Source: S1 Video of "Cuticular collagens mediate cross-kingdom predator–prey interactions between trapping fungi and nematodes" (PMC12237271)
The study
The authors use genetics in the nematode Caenorhabditis elegans to study how it interacts with its predator Arthrobotrys oligospora, a fungus that makes adhesive nets to catch nematodes. They mutagenised wild-type worms with EMS or ENU and tested their F2 progeny on fungal cultures carrying traps.

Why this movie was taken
It compares two strains on the fungus. Left panel, labelled N2: wild type. Right panel, labelled yph406: a mutant line from the screen. There is no fluorescent marker; these are light-microscope views of the fungal culture. In the authors' assays, traps are induced by adding wild-type worms a day earlier, so other worms may already be present; the paper does not say so for this movie. A dark, out-of-focus object in the first frame is not identified. The printed clock runs from 00:00:00 to 00:02:00, probably 2 min. Each panel has a scale bar; the right one appears to read 500 µm, and the left one is hard to read.

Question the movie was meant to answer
How does a worm of each strain move and behave when it meets the fungal traps?

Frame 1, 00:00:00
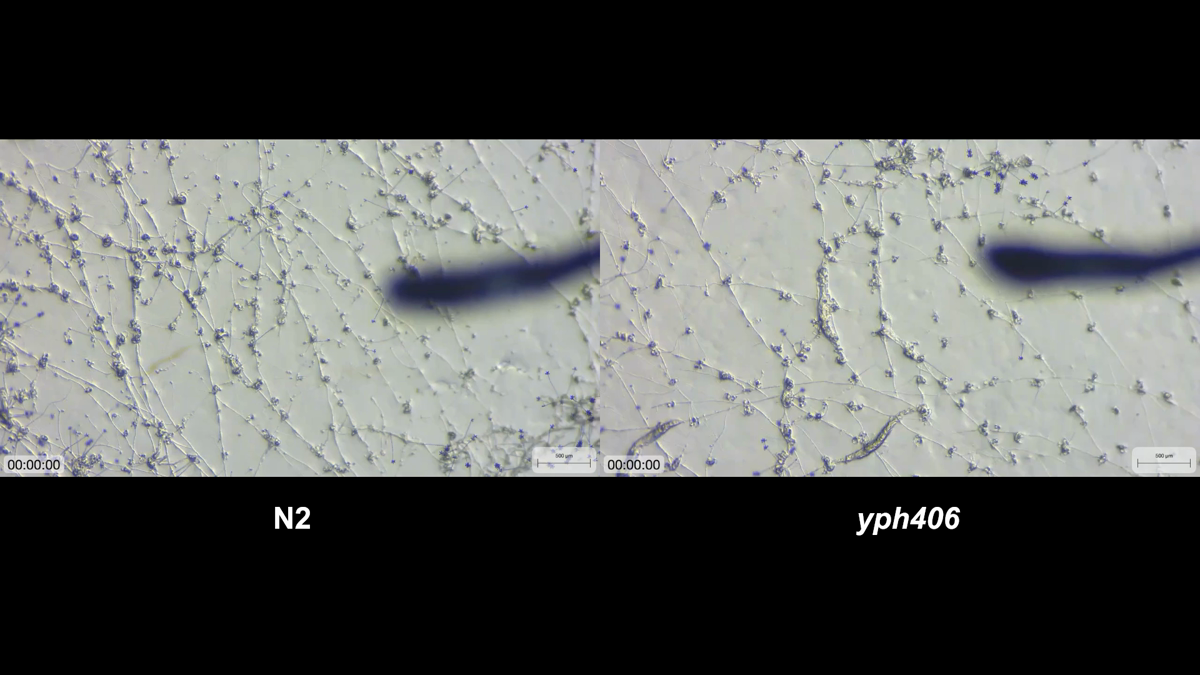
This is a predator and prey meeting on agar. *Arthrobotrys oligospora* usually lives as a saprophyte, but when starved and near nematodes it grows adhesive nets, loops of hyphal cells with a sticky surface. A worm crawls by passing bends along its body-wall muscles, so its cuticle sweeps across these nets. In other work, wild-type worms that touch a trap are glued, struggle hard, and typically fall quiet only after some 15–20 minutes, through an active sleep-like response (PMC12205622); the fungus then penetrates and digests them. The outcome depends on how well the worm's surface bonds to the adhesive and how forcefully it pulls, and a mutation could alter either, or the worm's behaviour around traps. The movie compares N2 and yph406 on these points.

At time zero the fungus is already armed in both panels: long hyphae carry compact, looped clusters at short intervals, most likely the nets. Small clusters on thin stalks are probably conidia on conidiophores, which are spores rather than traps. Two elongated bodies low in the yph406 panel look like nematodes, perhaps earlier trap-inducing prey, and a faint, blurred streak under N2 may be another; one frame cannot show whether they are alive. The large, defocused object lies above the culture and is probably the tool delivering the worm. No capture or escape can be judged yet.

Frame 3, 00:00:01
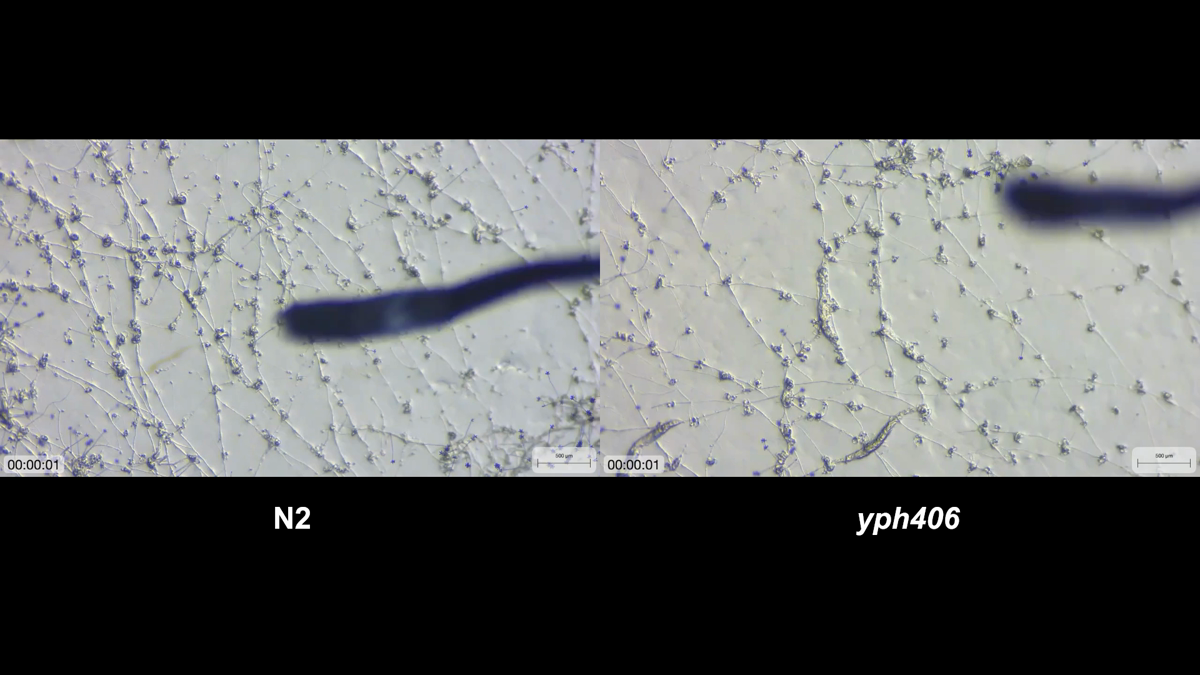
The fungus and its nets have not visibly changed over this second, as expected, since hyphae grow and build traps over minutes to hours. No freshly placed worm can be picked out in either panel, so the encounter has not visibly begun. The large object shifts as a rigid whole, without the travelling bends of a crawling worm. In N2 it moves further over the culture and comes into sharper focus, as if lowered toward the agar, while in yph406 it moves away toward the edge of the field. This supports its being a handling tool, probably a worm pick.

The worm-shaped bodies in the lower part of the yph406 panel and the faint one in N2 hold their posture. They may be captured or dead prey, but one second cannot exclude a paused live worm. A further elongated, net-studded mass along a hypha in the yph406 panel might be an earlier victim, though clustered traps would look similar.

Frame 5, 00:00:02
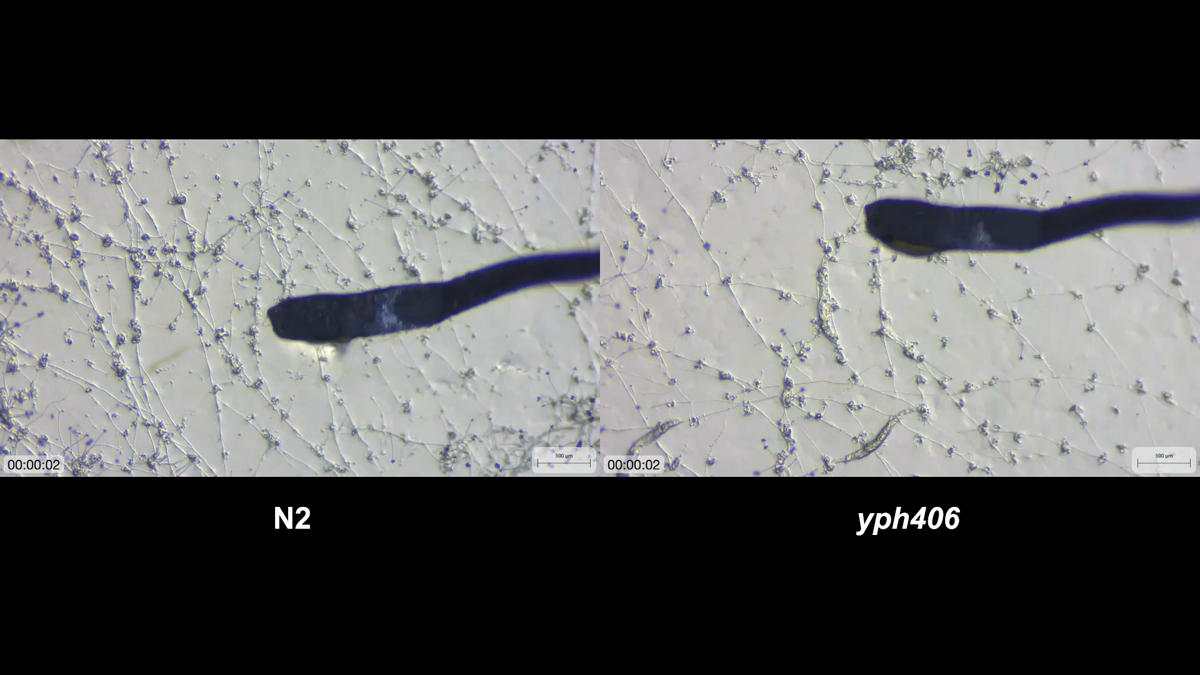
The worms are probably being delivered now: in both panels the pick has come down to about the focal plane of the hyphae, its surface now sharp, with the yph406 pick swinging back over the culture after its earlier retreat. In yph406 a translucent, rounded bulge lies along the underside of the tip. It could be the worm, or the sticky bacteria often used to lift worms. In N2 a bright patch with a small dark projection appears at the tip's lower edge, probably liquid or bacteria meeting the agar, or light bent by the touched surface. Neither feature shows a worm's bending, so I cannot yet say that either animal has been released.

The landing sites lie among existing nets, so a released worm should meet adhesive within a few body lengths of crawling. The nets have not visibly changed, and the worm-shaped bodies in both panels still hold their posture, which slightly favours earlier, immobilised prey over active worms.

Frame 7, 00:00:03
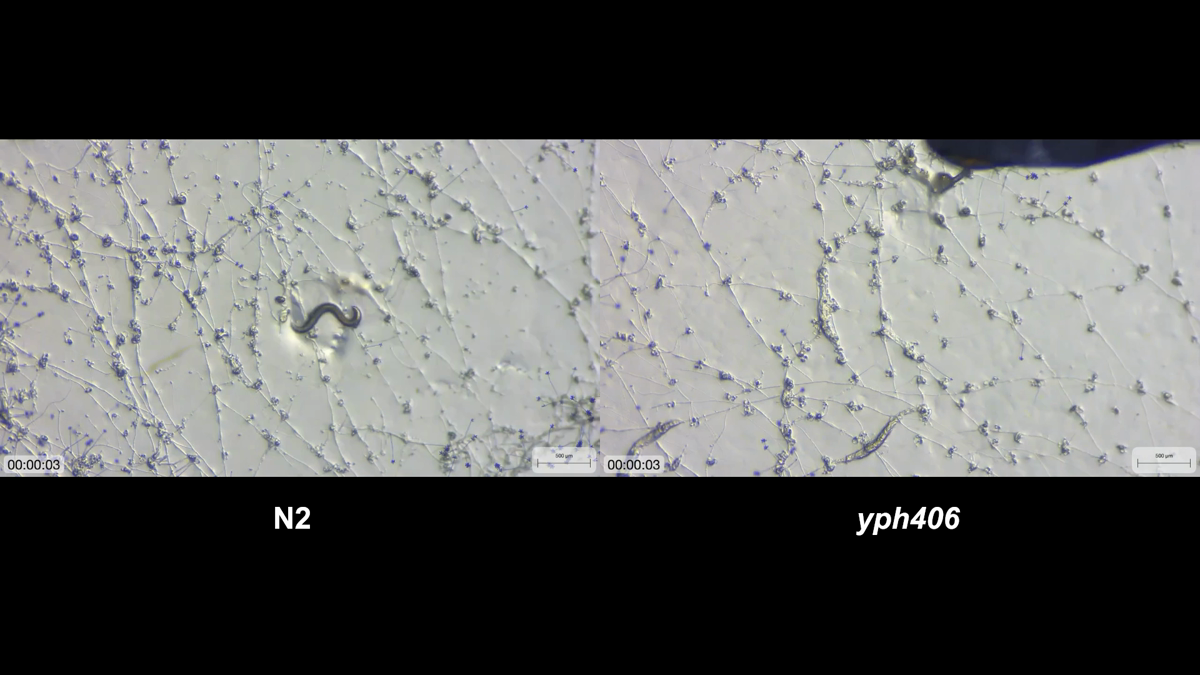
The wild-type worm is now on the agar, and its encounter with the fungus can begin. The pick has left N2, and where it touched down lies a dark nematode, roughly 1 mm along its body, so probably a young adult. Its body holds alternating bends, which dorsal and ventral body-wall muscles make by contracting in opposition. This suggests it survived transfer with muscle tone intact, but a single view does not show crawling. The bright rim around it is probably transferred bacteria, liquid or dented agar, and the small projection seen earlier may have been part of this worm. Nets lie close to one end, but adhesion cannot be judged until the body pulls against them.

In yph406 the pick has withdrawn to the edge of the field, leaving a bent, dark strand between its tip and the nets. This could be the mutant worm being released, or sticky bacteria drawn out; its release remains unconfirmed. The older worm-shaped bodies still do not move.

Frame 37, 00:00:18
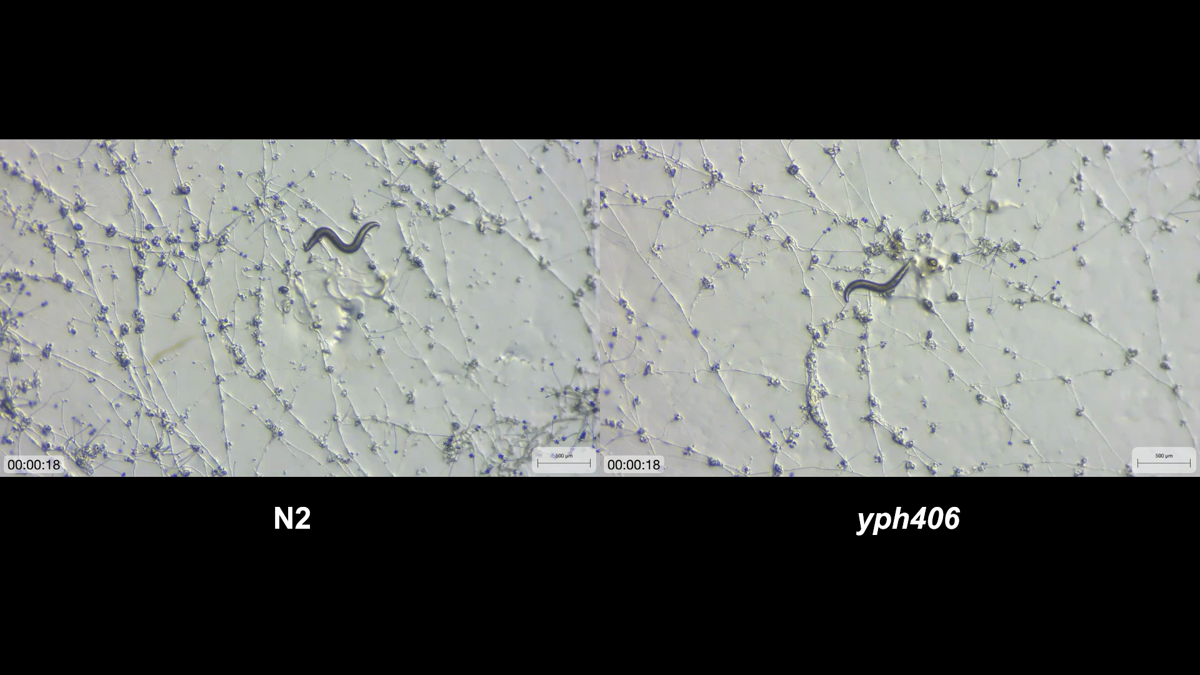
Both worms are now alive and crawling, and neither is clearly held yet. The wild-type worm spends about ten seconds turning in tight, deep bends where it landed, scoring looped tracks in the agar. From 14 s it crawls away, and by 16–18 s its whole body is off the site, which rules out lasting adhesion at the release point. The turning may be a reaction to handling, or reorientation on meeting nets. By 18 s its leading end reaches a fresh group of nets.

Release of yph406 is now confirmed. The mutant hardly advances between 8 and 11 s while lying across dense nets, then slides most of its body off them by 15 s with normal-looking bends. Any bond there was weak or absent, though I cannot see whether the cuticle touched adhesive. From 15 to 18 s its tapered rear, probably the tail, is still beside the same cluster but slips forward by about a fifth of a body length, so slow crawling fits better than a firm snag. The stage was moved here, taking the older bodies out of view.

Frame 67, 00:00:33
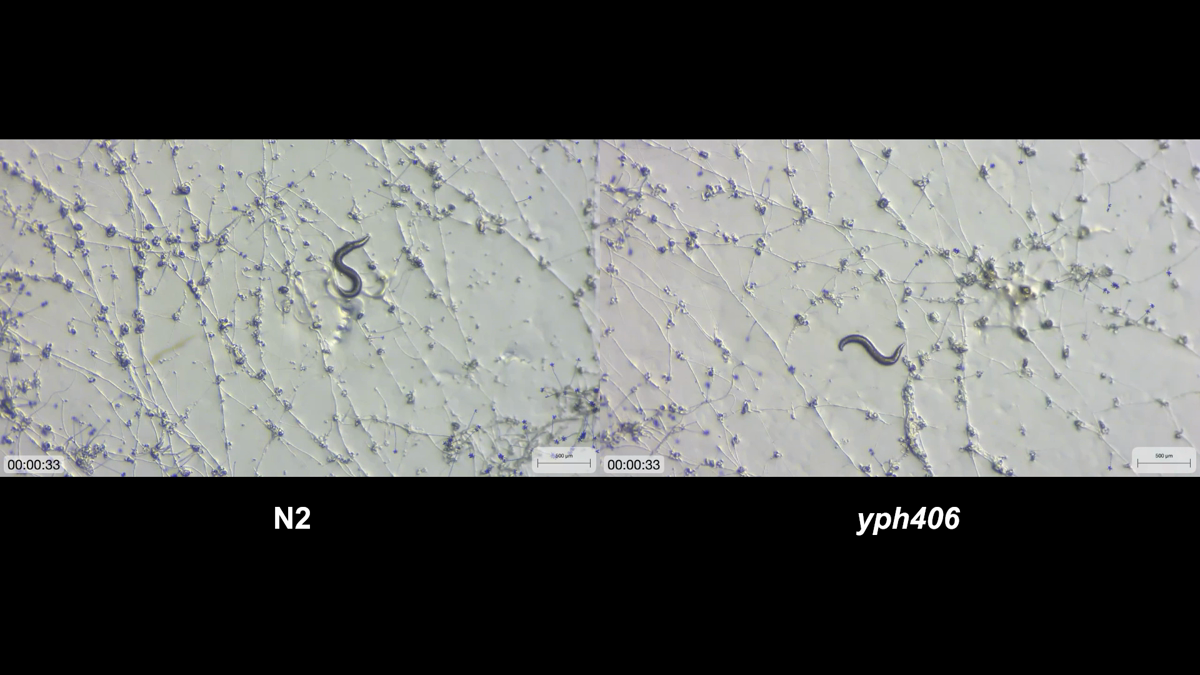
Both worms remain free, and each works locally among the nets, with stops and reversals and no steady run. The wild-type worm stays within about a body length of its release site. From 19 to 24 s its front end, probably the head, keeps touching or nearly touching one group of nets while the body folds deeply behind it, which could be a brief bond or repeated probing. At 25–26 s the head hooks sharply back alongside the body and comes away, so any bond there failed. The worm turns through this hairpin, the tapered tail trails past nearby by 28–30 s, and by 33 s the body lies back over the landing marks. A thin hypha that it crosses is bowed aside by the trailing body, so worm and fungus do touch here.

The mutant's tail clears the cluster by 20 s. It stalls at 23–25 s, then crawls forward until its front end reaches the next net-bearing hypha around 28–30 s. By 33 s it has backed away, leaving its tapered end near nets again. In *C. elegans*, touch to the nose triggers reversal, so contact probably prompted this, though spontaneous reversals are also common.

Strong bends continue in both strains, so neither looks exhausted or paralysed, and the strains do not yet differ clearly in capture.

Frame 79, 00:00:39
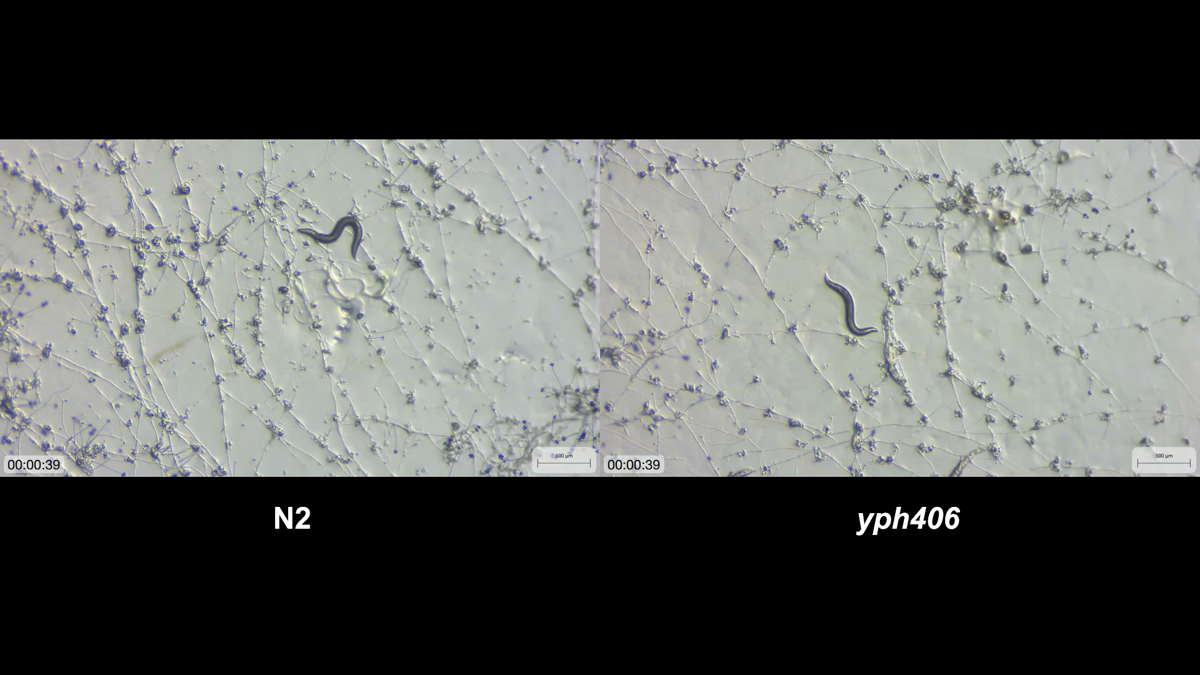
The mutant is completing an avoidance manoeuvre: having backed away from the net-bearing hypha by 33 s, it swings its blunt end, probably the head, through a hairpin bend at 34 s. It nearly pauses at 35–36 s, then draws its tapered tail around the curve and crawls off in a new direction. A reversal followed by a deep (omega) turn is a standard *C. elegans* response to unwelcome touch or chemicals, so its sensory-motor circuit seems able to do this, though the trigger is unseen. The new course points the front end toward another net-covered strand by 39 s, with a gap still visible. That strand's worm-like outline fits an old carcass, unproven.

The wild-type worm bunches into tight bends, then leaves its landing marks by 37 s with its head leading. From 37 to 39 s the head swings from side to side and creeps on at about a tenth of a body length per second, heading back toward the nets it left at 25–26 s. It is still moving, so it is not stuck there. Neither worm is clearly captured.

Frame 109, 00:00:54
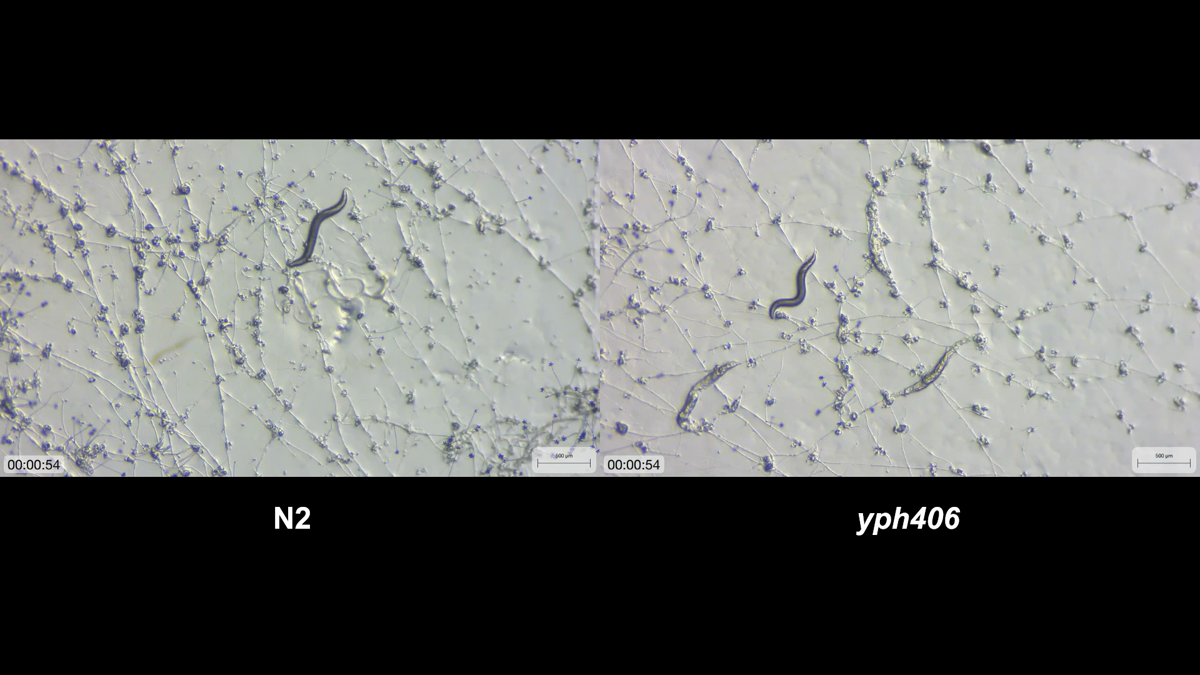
The wild-type worm is now probably caught by its head. It crawls forward into the nets it touched earlier, and from 40 to 47 s its head darts about there by up to a fifth of a body length. From about 48 s the snout stays at one net. At first bends run from the head backward, as in forward crawling, and the body bunches up against the net. From about 51 s the bends run the other way, from tail toward head, as in backing, and by 54 s the worm has stretched out taut, yet the snout does not come away. About six seconds of pushing and then pulling against a fixed head favour adhesive over a pause, though it could still break free. The muscles are clearly not paralysed.

The mutant's head reaches, or very nearly reaches, the net-covered strand at 41 s, then the worm backs off by about a third of a body length by 42 s and turns its head aside by 44 s. It probably sensed contact or a chemical cue and came away unbound. It crawls off until 51 s, then slows with its head among nets, either pausing or starting to stick.

The strand's worm-shaped mass and the two older bodies, back in view, look granular and net-studded and stay still, strengthening the case for consumed prey.

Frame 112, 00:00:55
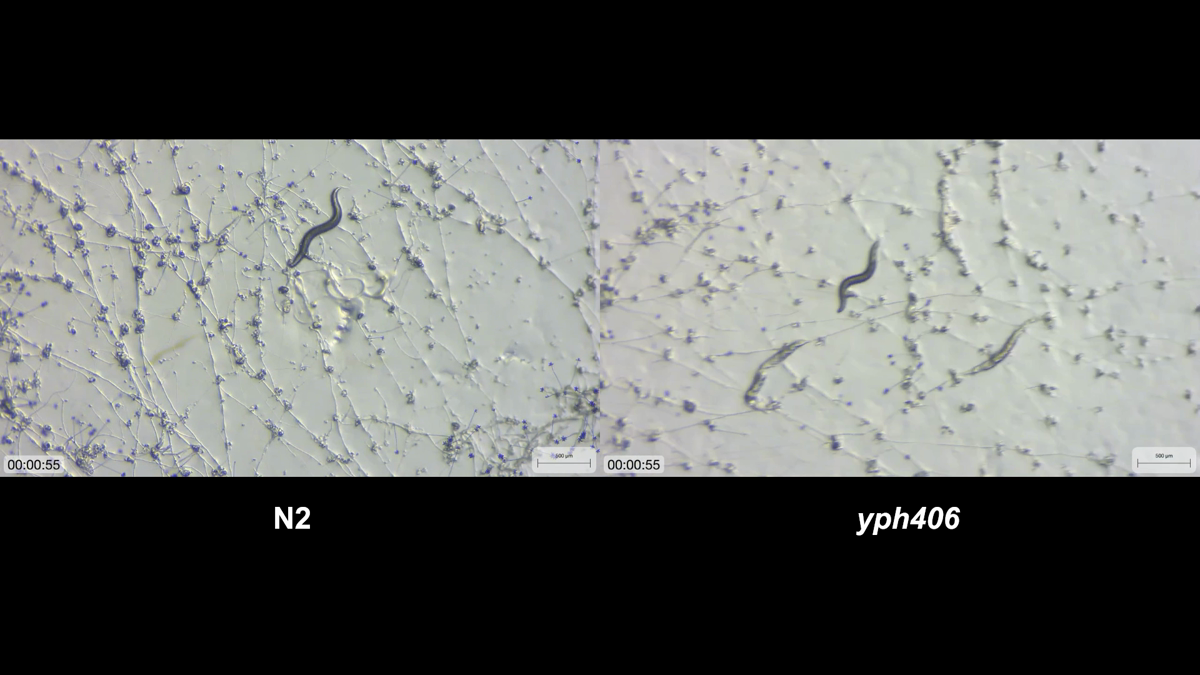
The mutant's head moves forward past the net where it had slowed, so my suspicion that its head was starting to stick is weakened. Judged against neighbouring nets and spores rather than the shifted, slightly blurred field, the head straightens out of its hook and extends beyond the net, while the tapered tail follows by perhaps a tenth to a fifth of a body length. The small side branch now seen on its body is that same net, lying against or just beside the cuticle. The head is therefore probably unbound, but the flank has entered possible contact with adhesive, and whether it bonds there will show only when the worm tries to move on.

In wild type, the head stays at its net while bends keep running toward it and the free, tapered tail swings, so the worm is still trying to back out. This extends the evidence for a local bond holding against active muscles to about seven seconds, although one more second cannot exclude a pause. The tail's movement shows the worm is not paralysed.

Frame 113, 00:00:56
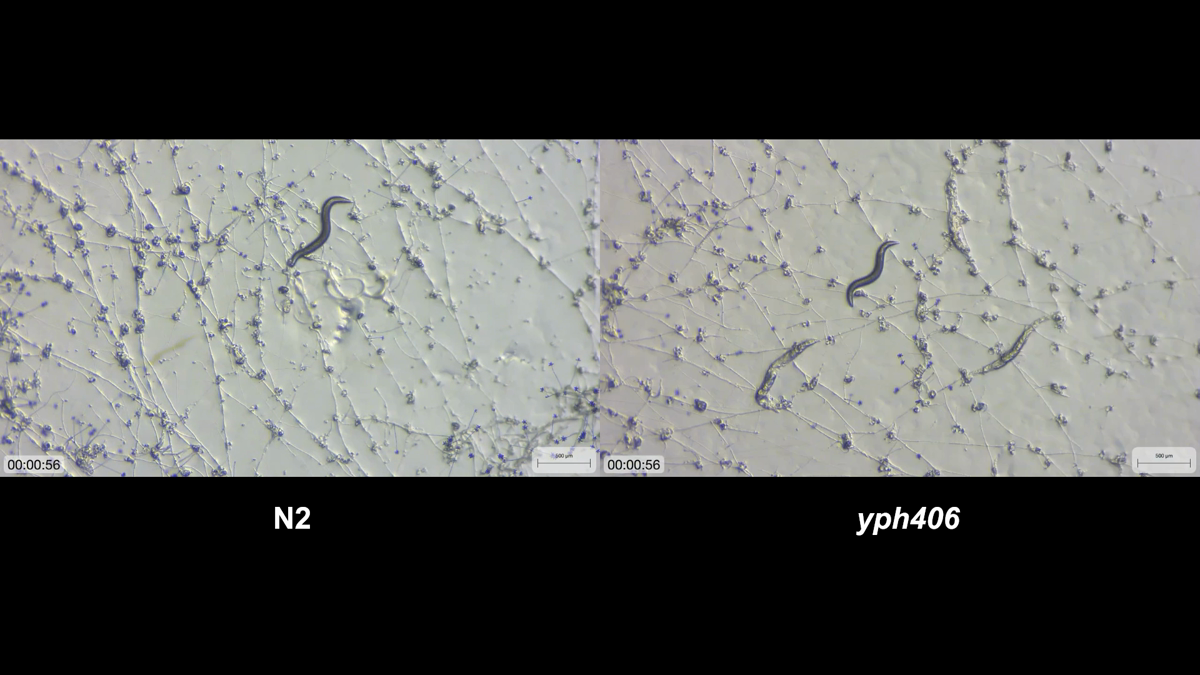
The mutant appears to begin backing up, although this could also be a local bend. Measured against the nets, which have shifted with the field, its tapered tail hooks sideways and slides across a hypha by roughly a tenth of its body length or a little more, and the midbody slips back slightly. The blunt head has not yet withdrawn and still reaches beyond the net it had just passed. The tail gets past that hypha without being visibly checked, so no bond is evident there. If the head or flank is stuck at the net, continued pulling should show it; a single second does not.

The wild-type worm's head stays put at its net while its tail swings into a hook. Strong bending against a fixed point has now lasted about eight seconds, which further favours adhesion.

Sharper focus shows the older bodies near the mutant as pale and granular inside, with one touching nets at both ends. This fits prey digested by hyphae growing within, probably earlier victims.

